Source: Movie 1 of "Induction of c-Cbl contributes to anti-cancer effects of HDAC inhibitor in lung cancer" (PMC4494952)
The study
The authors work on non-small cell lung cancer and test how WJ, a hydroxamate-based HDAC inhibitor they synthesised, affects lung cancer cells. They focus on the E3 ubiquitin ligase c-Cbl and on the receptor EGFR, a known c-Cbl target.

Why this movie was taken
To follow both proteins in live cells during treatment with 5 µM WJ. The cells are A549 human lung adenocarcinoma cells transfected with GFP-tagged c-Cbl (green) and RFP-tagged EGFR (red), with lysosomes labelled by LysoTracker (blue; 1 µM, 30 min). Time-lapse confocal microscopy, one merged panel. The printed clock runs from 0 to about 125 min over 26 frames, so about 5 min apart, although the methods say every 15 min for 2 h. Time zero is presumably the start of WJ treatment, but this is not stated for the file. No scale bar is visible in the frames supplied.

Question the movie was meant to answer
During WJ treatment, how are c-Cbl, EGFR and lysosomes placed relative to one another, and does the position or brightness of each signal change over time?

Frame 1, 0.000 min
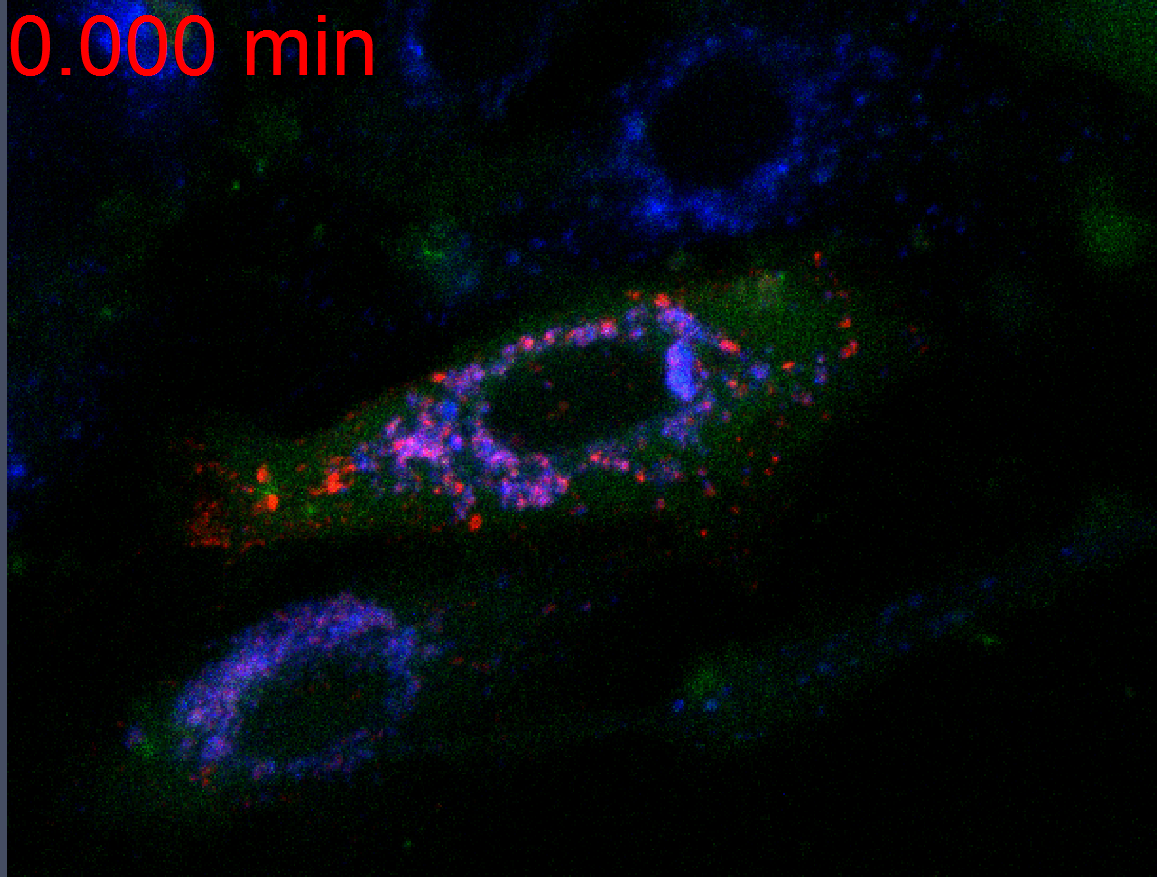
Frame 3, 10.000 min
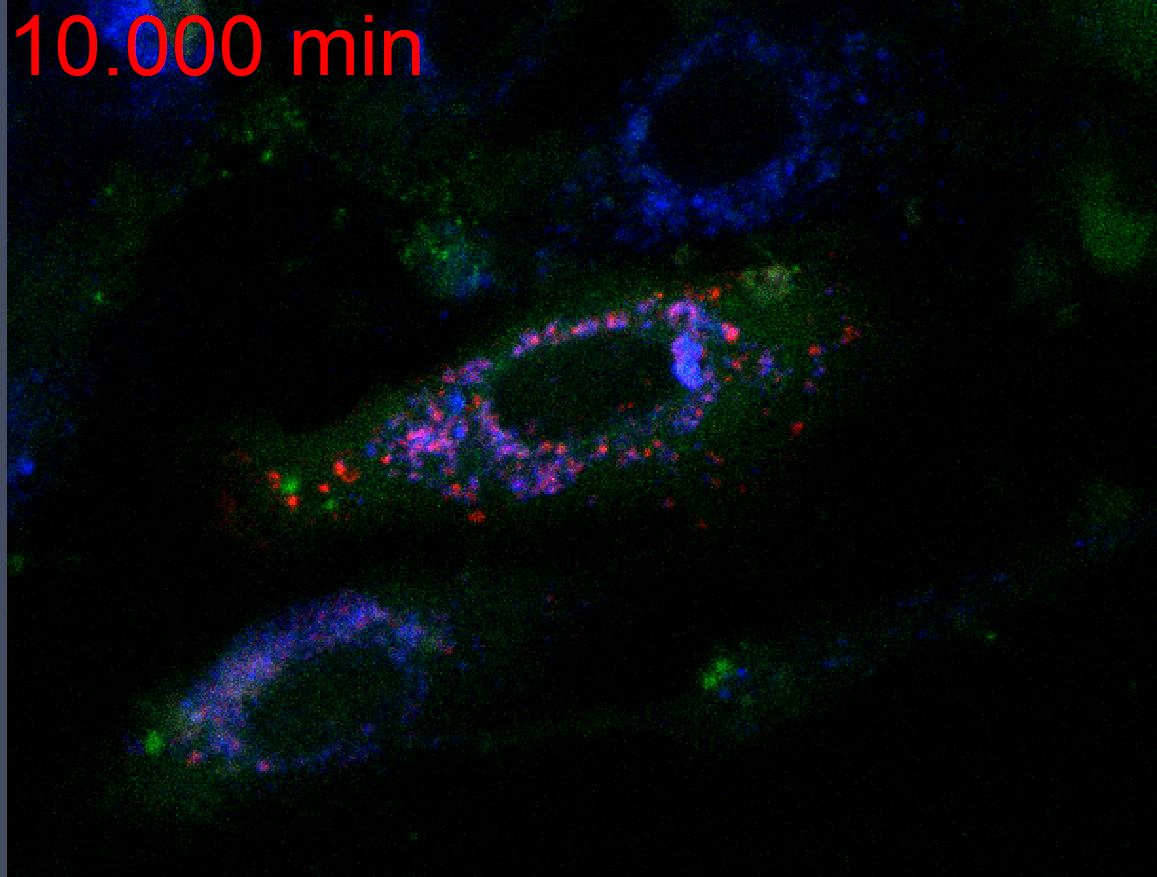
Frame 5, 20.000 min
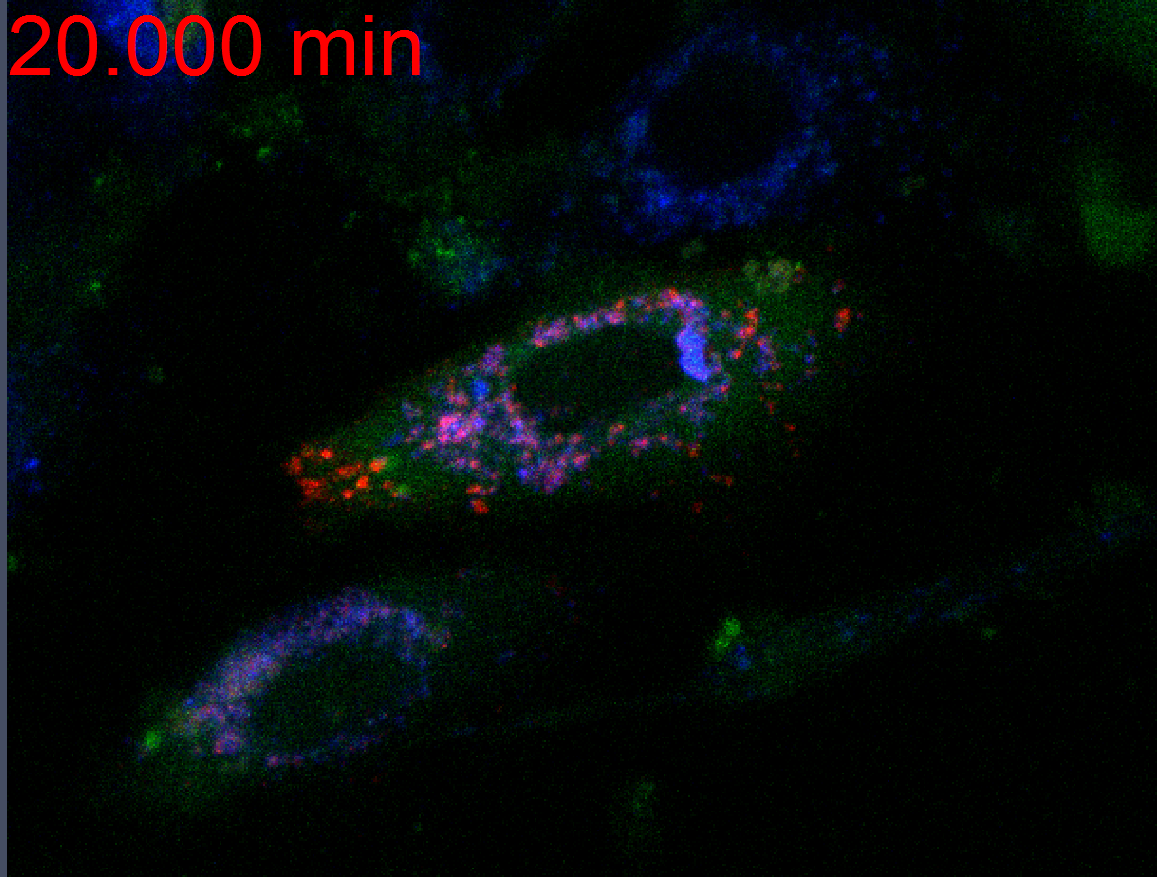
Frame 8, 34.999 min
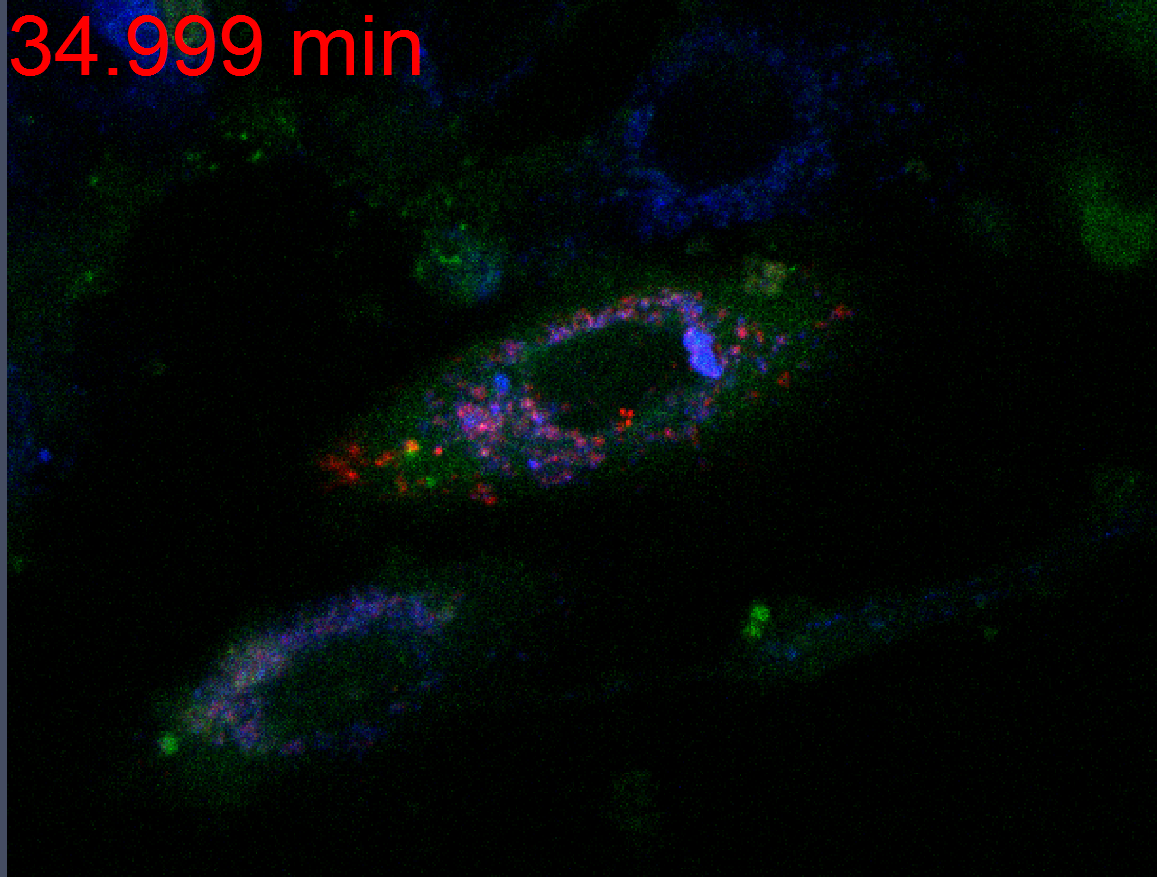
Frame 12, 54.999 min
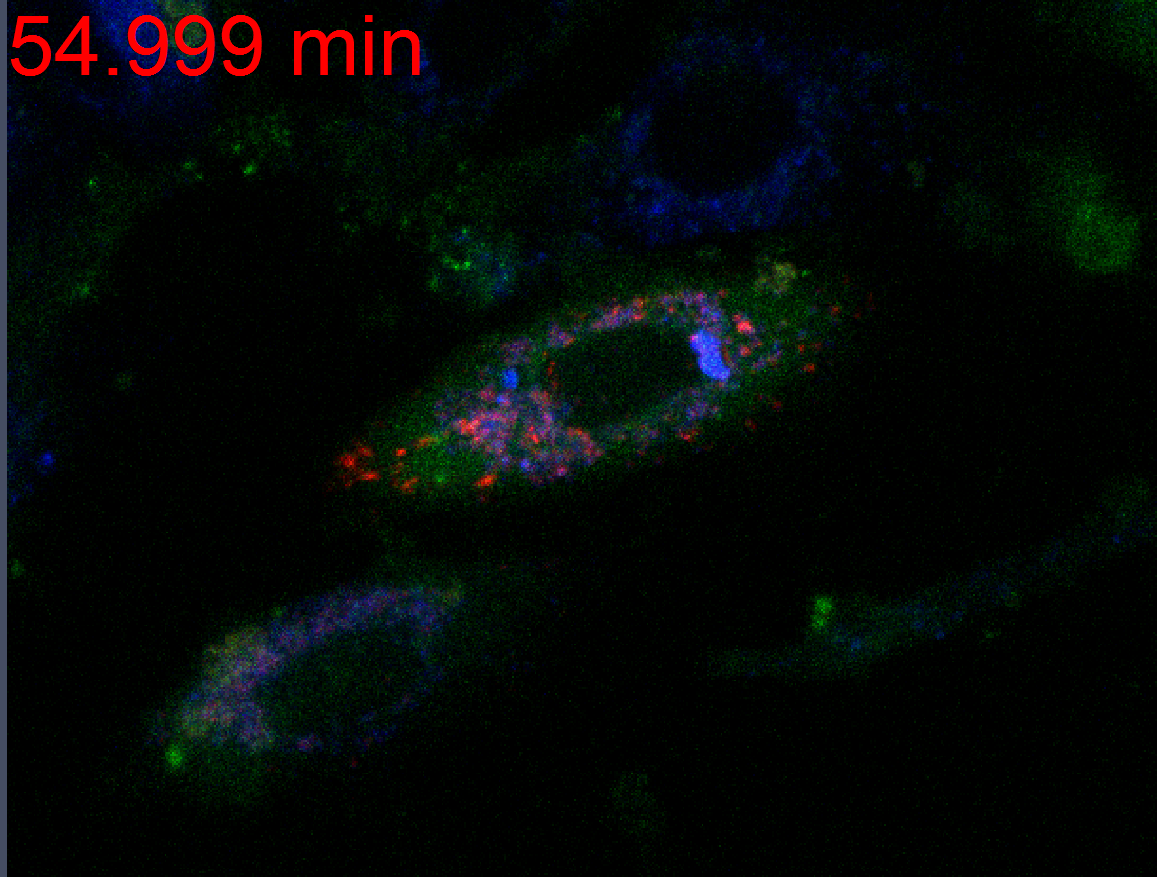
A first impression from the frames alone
Compact c-Cbl spots sit in the withdrawing ends of three separate cells, whatever their EGFR level. Seen: three cells each carry one or two compact c-Cbl-GFP spots in the cell end that later withdraws. The spots travel with those ends for about an hour or more. Those in the central cell and its neighbours brighten around 10 min, before the abrupt 15-20 min withdrawal of the central cell. The thin process shows no obvious EGFR, and the central cell's spots overlap EGFR closely only briefly (35 min). Known: c-Cbl also acts on integrin, Src-family and cytoskeletal signalling, not only on EGFR. Inference: the spots may mark adhesion turnover, membrane recycling or protein clearance at retracting ends, so an EGFR-only reading could miss a second c-Cbl pool. Overexpression aggregates carried passively into thin ends are a strong alternative, and the 10 min brightening may be focal.

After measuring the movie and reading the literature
Green spots near cell ends brighten with focus
Compact green spots do ride near the withdrawing ends of three shrinking lung cancer cells, but their early brightening follows focus, it does not foretell withdrawal, and nothing in this one movie shows that they have a function there.

What this movie cannot test comes first: there is no vehicle, GFP-only or adhesion-marker movie and no z-stack, so neither the identity nor the function of the spots can be shown. N is one movie and three cells.

In three of three named A549 cells, compact green spots lie towards an end that withdraws. They are well above noise, can be followed for about 45-85 min, and move with the cells while a nearby speck stays still. In the two cells that could be divided into thirds, green-only spots do favour the withdrawing end: 30/7/1 and 35/2/0 detections. That supports the first reader, although these are repeat sightings of a few bodies. Other parts of the field also hold such dots, 9-17 per frame in the upper left after frame 1, so the dots as such are not confined to withdrawing ends.

They are not at the tips. They ride 22-119 px behind, and in the process they sit on a side bump while the thread retracts past them.

The 10 min brightening is best read as focus. All four tracks peak in frame 3 and fall in frame 4, the smaller central spot only weakly. EGFR in the thin tip does the opposite. Brightness is opposed to red from the whole field, and from either cell alone. Distant dots share the peak in 8 of 12 cases. Some comparisons are weak: the smaller spot after frame 6 (p=0.11), two of the spot pairings, and mixed fixed-window controls. Bleaching or laser change would dim spots and field together. That the spots lie above the basal layer is inferred.

Brightness does not foretell withdrawal: the next-step relation is negative in four of four tests, and two steps ahead none is significant. The 15-20 min withdrawal is real, since an internal spot moved about 59 px, but its abruptness is partly focal. An EGFR vesicle lies 5-14 px from the larger central spot in 10 of 10 frames, so that contact is lasting while overlap is brief.

The paper reports 30 min co-localisation and does not mention the spots (Figures 2 and 3, text, supplement). The nearest paper opened, PMC5458201, gives c-Cbl a part in paxillin autophagy. What remains new is only the position of a few unidentified bodies. Overexpression aggregates, vesicles or debris carried passively are the likeliest, about 75%. As biology this ranks low; it cautions that brightness here follows focus.

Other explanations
1. c-Cbl pool acting in adhesion turnover or autophagy at withdrawing ends, about 7%. For: spots favour that end in 2 of 2 dividable cells; c-Cbl carries phospho-paxillin to autophagosomes (PMC5458201). Against: spots dim as the thin basal layer comes into focus, are not at the tip, and do not foretell withdrawal (0 of 8 tests positive and significant). Untested: any adhesion or autophagy marker.
2. c-Cbl next to EGFR endosomes, about 12%, for the larger central spot only (1 of about 5 bodies). For: red peak 5-14 px away in 10 of 10 frames. Against: process spots have no red; chance adjacency not excluded.
3. Drug-driven recruitment at 10 min, about 3%. Against: reversal in frame 4 in 4 of 4 tracks, shared by distant dots.
4. Noise, under 1%: contrast far above background in many frames.

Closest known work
PMC5458201 (opened, passages): c-Cbl as cargo receptor taking Y118-phospho-paxillin to autophagosomes in breast cancer cells. Same: c-Cbl beyond EGFR, in adhesion turnover. Differs: paxillin and LC3 were followed there; here no such marker, and the spots are behind the tip and behave as if above the basal layer. Left as new: only that a few c-Cbl-GFP bodies lie towards the withdrawing end in three A549 cells, of unknown nature.
PMC5288227 (search result only): c-CBL in melanoma migration and FAK-SRC; no end spots in the part shown.
PMC4503440 (search result only): alphaPIX sequesters c-Cbl in EGFR trafficking; no end spots in the part shown.
PMC5144149 (search result only): overexpressed Cav1-GFP forms aggresomes. Same kind of GFP-fusion inclusion; differs in protein and perinuclear place.
PMC5943362 (search result only): focus control in time-lapse microscopy.
Nine searches found no report of c-Cbl spots in withdrawing ends, nor of c-Cbl-GFP aggregates.

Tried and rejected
Automatic tracking of the two central spots merged and lost them after frame 5; replaced by seeded positions. Counts by region use hand-drawn boxes, not corrected for area, and cannot say whether each dot is in a cell. My first claim that such spots are not special to withdrawing ends was too wide: within the central and lower cells they are biased to that end. Fixed-window controls gave mixed signs as dots moved out. Of the upper-left dots chosen in frame 3, 11 of 16 peak there, a biased choice; the frame-7 choice gives 8 of 12. Central outline minima after frame 19 merge with other objects and were dropped; some lower-cell outlines failed. Frame 1 was left out of correlations. Field registration was inconsistent because cells move. Brightness against withdrawal uses small n (14-16) and edges that focus shifts.

